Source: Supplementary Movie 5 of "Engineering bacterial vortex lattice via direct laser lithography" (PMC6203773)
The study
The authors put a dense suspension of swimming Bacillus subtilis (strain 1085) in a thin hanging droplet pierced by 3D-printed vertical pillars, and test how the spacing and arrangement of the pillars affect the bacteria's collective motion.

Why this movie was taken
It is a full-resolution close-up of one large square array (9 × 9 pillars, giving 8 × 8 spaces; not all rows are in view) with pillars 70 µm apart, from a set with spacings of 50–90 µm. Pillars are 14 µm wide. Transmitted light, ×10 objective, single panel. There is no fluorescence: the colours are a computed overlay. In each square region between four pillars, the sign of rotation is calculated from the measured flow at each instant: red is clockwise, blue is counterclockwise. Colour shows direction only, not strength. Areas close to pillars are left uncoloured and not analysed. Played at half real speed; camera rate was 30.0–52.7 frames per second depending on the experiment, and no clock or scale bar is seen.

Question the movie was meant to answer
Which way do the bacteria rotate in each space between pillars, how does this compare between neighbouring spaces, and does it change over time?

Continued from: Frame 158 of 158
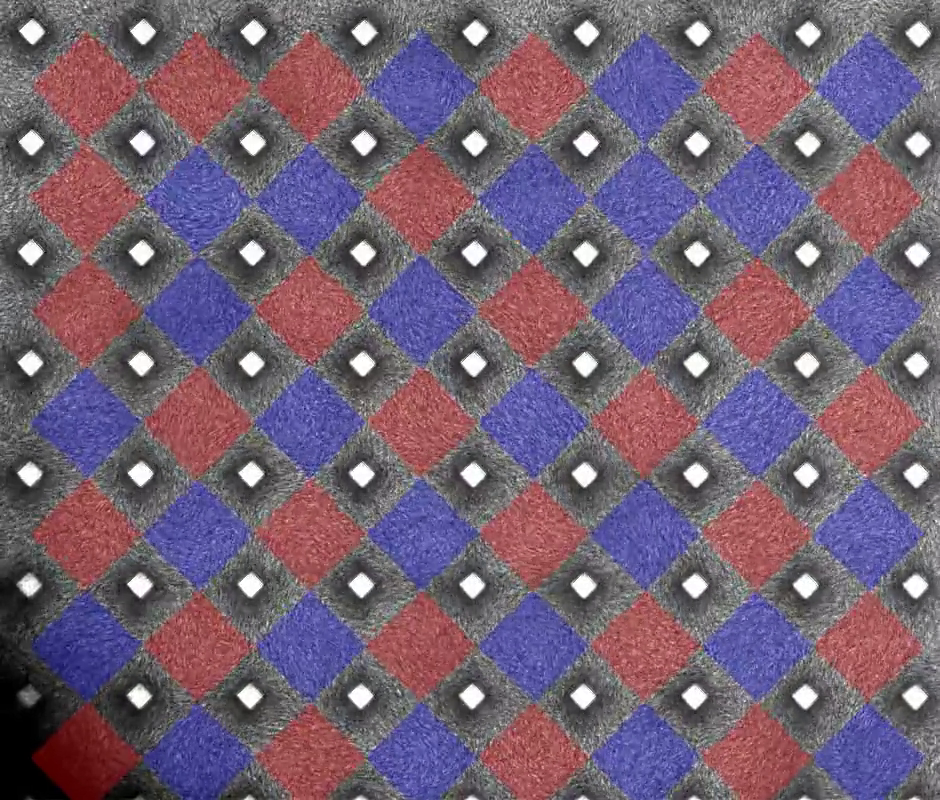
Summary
Densely packed *B. subtilis* swim in aligned streams that curl into vortices. At 70 µm spacing, the pillars hold about one net rotation per space, and neighbours mostly counter-rotate, so cells on both sides of a shared gap can swim the same way. The checkerboard was present from frame 1 (53 of 56 spaces in register) and kept the same phase throughout. Order ranged from 49 (frame 20) to 55 (first at frame 70), averaging 52.5 and ending at 52. Errors arose continually, mostly in the top row and left column, and healed, flickered or moved one space. One top-row misfit lasted from frame 43 to 121, with a return at 110–113. Interior faults were rarer and shorter, though one second-row fault spanned frames 128–141 with brief returns. The lower four rows ended in register. Cell motion measured from the images agrees with the overlaid sense in 96% of cases; vortices out of register circulate at about half the usual strength, and those about to reverse weaken several frames beforehand. Neighbour coupling competing with turbulent fluctuations is the likely explanation, but the movie measures neither. At the stated camera rates the clip covers about 3–5 s.

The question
Each space has a definite sense at each instant. About 90% of adjacent pairs rotate oppositely, and half of all rotations are clockwise. Frames 1, 40, 84, 119 and 158 show the same checkerboard, with 3, 3, 2, 3 and 4 exceptions. Rotation does change over time, but locally: individual vortices reverse while the overall pattern never inverts. The movie answers the question clearly for these seven visible rows over this short period. One row is unseen, the dim lower-left corner is uncertain, and why senses alternate is not shown. In the full-length companion recording (Supplementary Movie 4), neighbours alternate most strongly at 70 µm, almost as strongly at 60 µm, and less at 50, 80 and 90 µm.

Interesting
1. Errors can move by hand-off: a vortex beside a misfit reverses, then the misfit does (frames 109–115, 126–127, 152–157). In this clip alone, new errors appear beside existing ones no more often than chance (24 of 73). In the longer recording, sampled every fourth frame, 39% do, against 19% with each space's record shifted in time, and the excess is absent two or three spaces away. Short-range spread is therefore likely, its mechanism unknown. Test: measure gap flow before each flip.

2. Errors recur at the border: 13% of the time there, against 1.5% in the interior. In-register border vortices also circulate about a quarter more slowly. In the longer recording the left column stays error-prone (16%) but the top row does not (4%), so the top-row trouble here was partly temporary. Missing neighbours, outside flow or uneven droplet thickness could explain the pattern. Test: map thickness and compare walled with open borders.

3. The checkerboard phase persists although single vortices reverse, suggesting collective memory. It never inverted in the longer recording (about 40–65 s). The 60 µm array held the opposite phase relative to its upper-left corner, so a bias shared by all arrays is unlikely, but one fixed in each array is possible. Test: reload the droplet repeatedly. An unbiased lattice should choose either phase equally often.

